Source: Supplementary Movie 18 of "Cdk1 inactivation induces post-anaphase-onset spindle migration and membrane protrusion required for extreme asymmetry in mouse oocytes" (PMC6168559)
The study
The authors film live mouse oocytes in meiosis I, the division that normally yields a large oocyte and a small polar body, and test how the cell-cycle kinase Cdk1, the spindle and F-actin affect the spindle's position and the shape of the oocyte surface.

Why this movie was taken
It belongs to a set in which oocytes received the Cdk1 inhibitor flavopiridol (5 µM) about 2–3 h after germinal vesicle breakdown, before the spindle has moved to the cortex. One oocyte is shown in a single panel: brightfield merged with a maximum projection of fluorescence. By the paper's usual scheme, green is SiR-Tubulin (microtubules, spindle) and red is H2B-RFP (chromosomes); overlap looks yellow. The full description of this movie was not available, so the colours are inferred. Frames are 5 min apart; the clock (hh:mm) runs from 00:00 to 02:10, its zero point not stated. No scale bar length is known.

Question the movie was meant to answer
After early Cdk1 inhibition, what happens to the spindle, the chromosomes and the outline of the oocyte over time?

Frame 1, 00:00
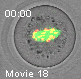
This mouse oocyte is in prometaphase of meiosis I: it has built a bipolar-looking spindle near its centre but has not yet aligned its chromosomes. The SiR-Tubulin signal (marker assignment inferred) forms an elongated spindle, tapered at one end and blunter at the other. H2B-RFP chromosomes lie scattered along its length, many at its edges, with no metaphase plate.

Mouse oocytes lack centrioles, so after germinal vesicle breakdown many acentriolar organizing centres nucleate microtubules, and motors sort them into two poles. High Cdk1–cyclin B activity keeps chromosomes condensed and sustains the M-phase spindle. Over several hours the bivalents normally align, and F-actin helps carry the spindle to the cortex. Anaphase then follows as APC/C destroys cyclin B, and a small polar body is cut off, leaving a large egg.

Flavopiridol removes Cdk1 activity early, while the spindle is still central. The test is whether this forced M-phase exit alone can move the spindle, separate chromosomes or reshape the cortex. Here the surface is smooth and nearly circular, with no bulge or furrow, and granular organelles ring the spindle region, leaving a clearer periphery. Since the clock's zero is unstated, I can't tell whether the drug is already acting.

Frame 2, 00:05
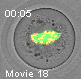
The oocyte is still in prometaphase, and nothing in these five minutes shows M-phase exit. The spindle keeps its length, its tilt and its one tapered, one blunter end. It also stays central, because the whole oocyte shifted in the field and the spindle and its ring of organelles moved with it.

The H2B-RFP chromosomes make only small local moves: two near the middle of the spindle now lie closer together or overlap, while others still sit at the blunt end and along the sides. They neither gather into a plate nor separate into two sets. Such short moves fit kinetochores and chromosome arms being pushed and pulled by spindle microtubules, though a projection can also make separate chromosomes appear to meet.

The cortex remains round and smooth. Either Cdk1 activity has not yet fallen far, or its loss has not yet altered spindle and cortex; these frames cannot separate the two.

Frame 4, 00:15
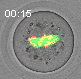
The spindle is beginning to remodel while the oocyte remains unpolarized. It stays central but looks slightly slimmer, and its tapered end becomes more ragged. At the opposite, blunt end, SiR-Tubulin has pushed outward by about 2% of the oocyte's diameter, and several chromosomes have moved out with it and now project past the dense microtubules, where H2B-RFP had mostly overlapped them. A nearly chromosome-free stretch of spindle separates this group from the larger set across the middle and tapered half.

Because the microtubule end moves out together with its chromosomes, slight lengthening at this pole explains the change better than microtubules thinning around chromosomes that stay put. Falling Cdk1 activity, which alters microtubule turnover and motor regulation, could do this, but ordinary prometaphase sorting could look similar. Because no metaphase plate formed first and the groups are unequal, this is not evidence of anaphase separation of paired homologs.

The cortex stays round and smooth, with no bulge or furrow, so any spindle response so far precedes a visible change in oocyte shape.

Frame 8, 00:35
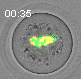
The spindle is shortening, mostly because its blunt end draws back in, while the larger chromosome set packs together. SiR-Tubulin loses about an eighth of its length between 00:15 and 00:35; the blunt end moves inward by about 4% of the oocyte's diameter and brings its small chromosome group along, reversing the earlier outward move. The tapered tip keeps nearly its place in the cell but thins to loose wisps. Scattered H2B-RFP bodies merge by about 00:25 into a nearly continuous mass with a small gap inside, and dense spindle remains around and between the chromosomes.

This fits falling Cdk1 activity. In somatic cells, flavopiridol itself makes mitotic chromosomes cluster, as the Ki-67 brush that keeps their surfaces apart collapses (PMC8786303), and altered phosphorylation can also change microtubule turnover and pole focusing. Normal congression could gather chromosomes too, but it would not be expected to shorten the spindle and fray a pole.

The gap between the two chromosome groups does not widen, which argues against anaphase. The spindle remains central and the cortex round, so its remodelling has not yet visibly polarized the oocyte.

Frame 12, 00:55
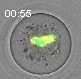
The spindle is becoming more compact and irregular without disassembling, and it has begun to shift off centre. The wisps at the formerly tapered pole vary from frame to frame, but dense SiR-Tubulin still closes that end, which is now blunter. Overall the spindle is slightly shorter, and it keeps an angular side projection around a single chromosome.

The larger H2B-RFP mass has nearly filled its internal gap, and by 00:55 two blunt-end chromosomes touch or overlap. The chromosomes are still in separate groups that move no farther apart, so this is clumping rather than segregation. Low Cdk1 activity probably lets chromosomes adhere while microtubules persist; in other cells, Cdk1 loss can remodel microtubules rather than abolish them.

Both ends of the spindle, and the chromatin with them, have moved by about 3–4% of the oocyte's diameter toward the formerly tapered end's side. The ring of large organelles turns by only a couple of degrees meanwhile, so the spindle is probably moving through the cytoplasm rather than being carried by a rolling cell. The surface stays round, with no sign of polarization.

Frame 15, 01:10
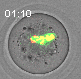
The chromatin is joining up along the length of the spindle, which argues further against segregation. The H2B-RFP mass at the formerly tapered end packs into a smoother clump. Chromatin also occupies the middle of the spindle and reaches the once-isolated chromosome on its side projection, so the gap toward the blunt-end group has largely closed. Low Cdk1 activity probably makes chromosome surfaces adhesive, although overlap in projection can exaggerate contact. SiR-Tubulin still outlines an elongated, irregular spindle, so microtubules persist around the clumping chromatin.

The spindle has also moved another 4–5% of the oocyte's diameter toward the cortex, obliquely toward the formerly tapered end's side. Large organelles mostly kept their places within the cell, which again favours real spindle movement over rolling. Actin-based forces could drive this, but F-actin is not visible here. The spindle remains far from the cortex, which stays round and smooth.

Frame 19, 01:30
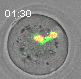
The clumping chromatin is gathering into two unequal masses as the whole spindle advances toward the cortex. Chromatin from the middle and blunt end packs into a trailing mass, while the leading mass, at the formerly tapered end, becomes compact. By 01:20 the spindle narrows and bends between them, and by 01:30 only a thin H2B-RFP strand and a SiR-Tubulin bundle still link them.

The spindle barely lengthens: both masses move cortexward by roughly 6–7% of the oocyte's diameter, so this is translocation with clumping rather than anaphase elongation. The strand suggests chromosomes stuck together or stretched, probably without orderly homolog separation. Most organelles lag behind, supporting real movement, possibly actin-driven.

The oocyte is starting to lose its circular outline. From 01:20 it becomes slightly longer along one axis, by about 3–4% at 01:30, and the cortex near the leading mass flattens a little and shows a broader dark edge. In mouse oocytes, chromatin-generated Ran-GTP remodels nearby cortical actin at a distance (PMC3690527); this could be its start. The flattening is not yet centred on the chromatin, however, since the opposite flank flattens too, so a general change in cortical tension as Cdk1 activity falls is also possible.

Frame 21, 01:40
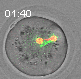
The oocyte is condensing its two chromatin masses while losing much of the microtubule material around them. The trailing mass rounds into a smooth ball. The H2B-RFP strand thins to its narrowest beside this ball by 01:40 and leaves a tail on the leading mass, but weak signal still bridges the gap, so the link is probably stretched rather than broken. The masses do not move apart, so anaphase-like pulling still looks unlikely; chromatin compaction may have drawn the strand taut.

SiR-Tubulin retreats from the trailing mass but persists as a bundle beside the strand, extending past the ball's flank. These microtubules may be a stable remnant of the spindle's middle, no longer organized around both masses.

The leading mass gains little on the cortex, but the oocyte's shape changes more clearly: it is now about 5% longer along one axis. The surface flattens beside the leading mass, inward by about 3% of the radius, while the cortex facing the mass keeps or slightly exceeds its curvature. A faint line bounds a clear zone beneath its broad edge. This strengthens the case for early polarization, though an out-of-focus bulge or tilt could also produce that line.

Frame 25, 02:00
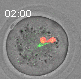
The two chromatin masses are drawing together as the oocyte loses the microtubules that probably held them apart. Their spacing falls by roughly 7% of the oocyte's diameter, mostly because the trailing ball moves forward while the leading mass slips slightly back from the cortex. The H2B-RFP strand shortens and thickens, and it visibly meets the ball, so the chromatin has stayed one connected body. Elastic recoil of stuck chromatin could pull the masses together, though actin-driven pushing on the ball could contribute. Either way, this is the opposite of segregation.

SiR-Tubulin fades around both masses, and the side bundle thins and withdraws from the leading end, leaving its brightest part beside and behind the ball, perhaps a surviving pole or organizing-centre cluster.

The leading mass has stalled, with organelles now gathered ahead of it, yet the cortex stays out of round. Between 01:50 and 02:00 the surface facing the leading mass swells outward by about 3% of the oocyte's radius while the surface on either side is drawn in by 1–3%, making a broad, shallow convexity centred on the chromatin. Its position supports local, chromatin-directed polarization, although no actin marker is present, and the inner line and broad edge fade. The swelling is too shallow to be a polar-body protrusion, and no furrow appears.

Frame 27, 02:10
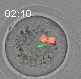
The oocyte ends this sequence with its chromatin regathering and its spindle nearly gone. The two H2B-RFP masses close by another 2–3% of the oocyte's diameter, mainly because the trailing ball keeps advancing while the leading mass stays stalled. The strand becomes a short neck as its material gathers into the leading mass, now almost as large as the ball. This supports recoil or cohesion of joined chromatin, although cytoplasmic forces on the ball remain possible.

SiR-Tubulin is reduced to a thin, broken bundle beside the chromatin, increasingly separate from the ball, so these microtubules are unlikely to be drawing the masses together. They probably depolymerize slowly now that low Cdk1 activity no longer sustains a spindle. The chromatin stays compact, and no nuclear envelope can be seen.

The shallow swelling of the cortex facing the leading mass relaxes to roughly half its height, so the oocyte is rounder but has not regained the circle it started with. Polarization, if that is what this was, is subsiding without a furrow. Here the spindle moved only partway cortexward, chromatin clumped without lasting segregation, and no polar body formed.

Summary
A meiosis I oocyte depends on Cdk1–cyclin B to keep chromosomes condensed and an acentriolar spindle organized. Normally F-actin helps bring the spindle to the cortex before anaphase makes a polar body.

Here the spindle starts central in prometaphase, with scattered chromosomes and no metaphase plate (00:00). It slims and pushes out slightly at its blunt end by 00:15, then shortens, mostly from that end, by 00:35, while chromosomes begin clumping. From about 00:55 it is moving off centre, and by 01:10 chromatin lies along the whole of a shorter, irregular spindle. By 01:30 the chromatin forms two unequal masses joined by a strand and a microtubule bundle. By 01:40 the trailing mass is a smooth ball, spindle microtubules are retreating, and the oocyte is out of round. The masses then draw together while the cortex facing them swells slightly (02:00); at 02:10 they share a short neck and only a thin bundle of microtubules remains. This probably reflects M-phase exit without orderly segregation: Cdk1 loss lets chromosomes stick, as flavopiridol does in somatic cells (PMC8786303), and lets the spindle decay. Cdk1 activity itself was not measured.

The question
The movie answers this partly. The spindle shortens, loses order, moves partway to the cortex and nearly disappears (00:35, 01:10, 01:40, 02:10). The chromosomes never form a plate; they clump into two connected masses that approach each other instead of separating (01:40, 02:10). Chromatin as a whole ends displaced from the centre by slightly more than a fifth of the oocyte's diameter, still clear of the cortex. The outline is circular until about 01:15, then distorts: the surface flattens beside the leading mass (01:40) and becomes a broad, shallow convexity facing it, about 3% of the radius high (01:50–02:00), which has only partly relaxed by 02:10. No furrow or polar body appears.

Other oocytes from the study give context. In an untreated one, over the hours after spindle assembly, the spindle grows and chromosomes collect at its middle without fusing. In one given flavopiridol at 4 h after germinal vesicle breakdown, the spindle reached the cortex and protruded within about 30 min, and its chromosomes were drawn into two linked masses on either side of the furrow. One oocyte, without an F-actin marker or a known drug-addition time, cannot establish cause.

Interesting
1. A microtubule bundle outlasts the spindle away from the chromatin (01:40, 02:10). It could be a stable remnant or an organizing-centre cluster, or be prolonged by SiR-Tubulin, which is taxane-based. Its presence is clear, its identity unknown. Test with pericentrin and PRC1 staining, and with fluorescent tubulin instead of the dye.

2. The two chromatin masses draw together as microtubules vanish, suggesting that spindle remnants held them apart against elastic, adhesive chromatin. They separated into linked masses with no furrow to divide them, unlike the oocyte treated at 4 h. I am confident of the approach, moderately of the cause. Test by laser-cutting the strand, depolymerizing microtubules early, or altering Ki-67, a chromosome surface protein.

3. Cortexward movement stalls, yet the cortex facing the chromatin swells slightly and then relaxes. Chromatin may come close enough for weak Ran-GTP signalling, then lack the spindle or force needed for a full protrusion. I am fairly confident of the shape change, much less of its cause, since tilt could contribute. Test with live F-actin and Ran-GTP reporters, dominant-negative Ran and Arp2/3 or formin inhibitors.

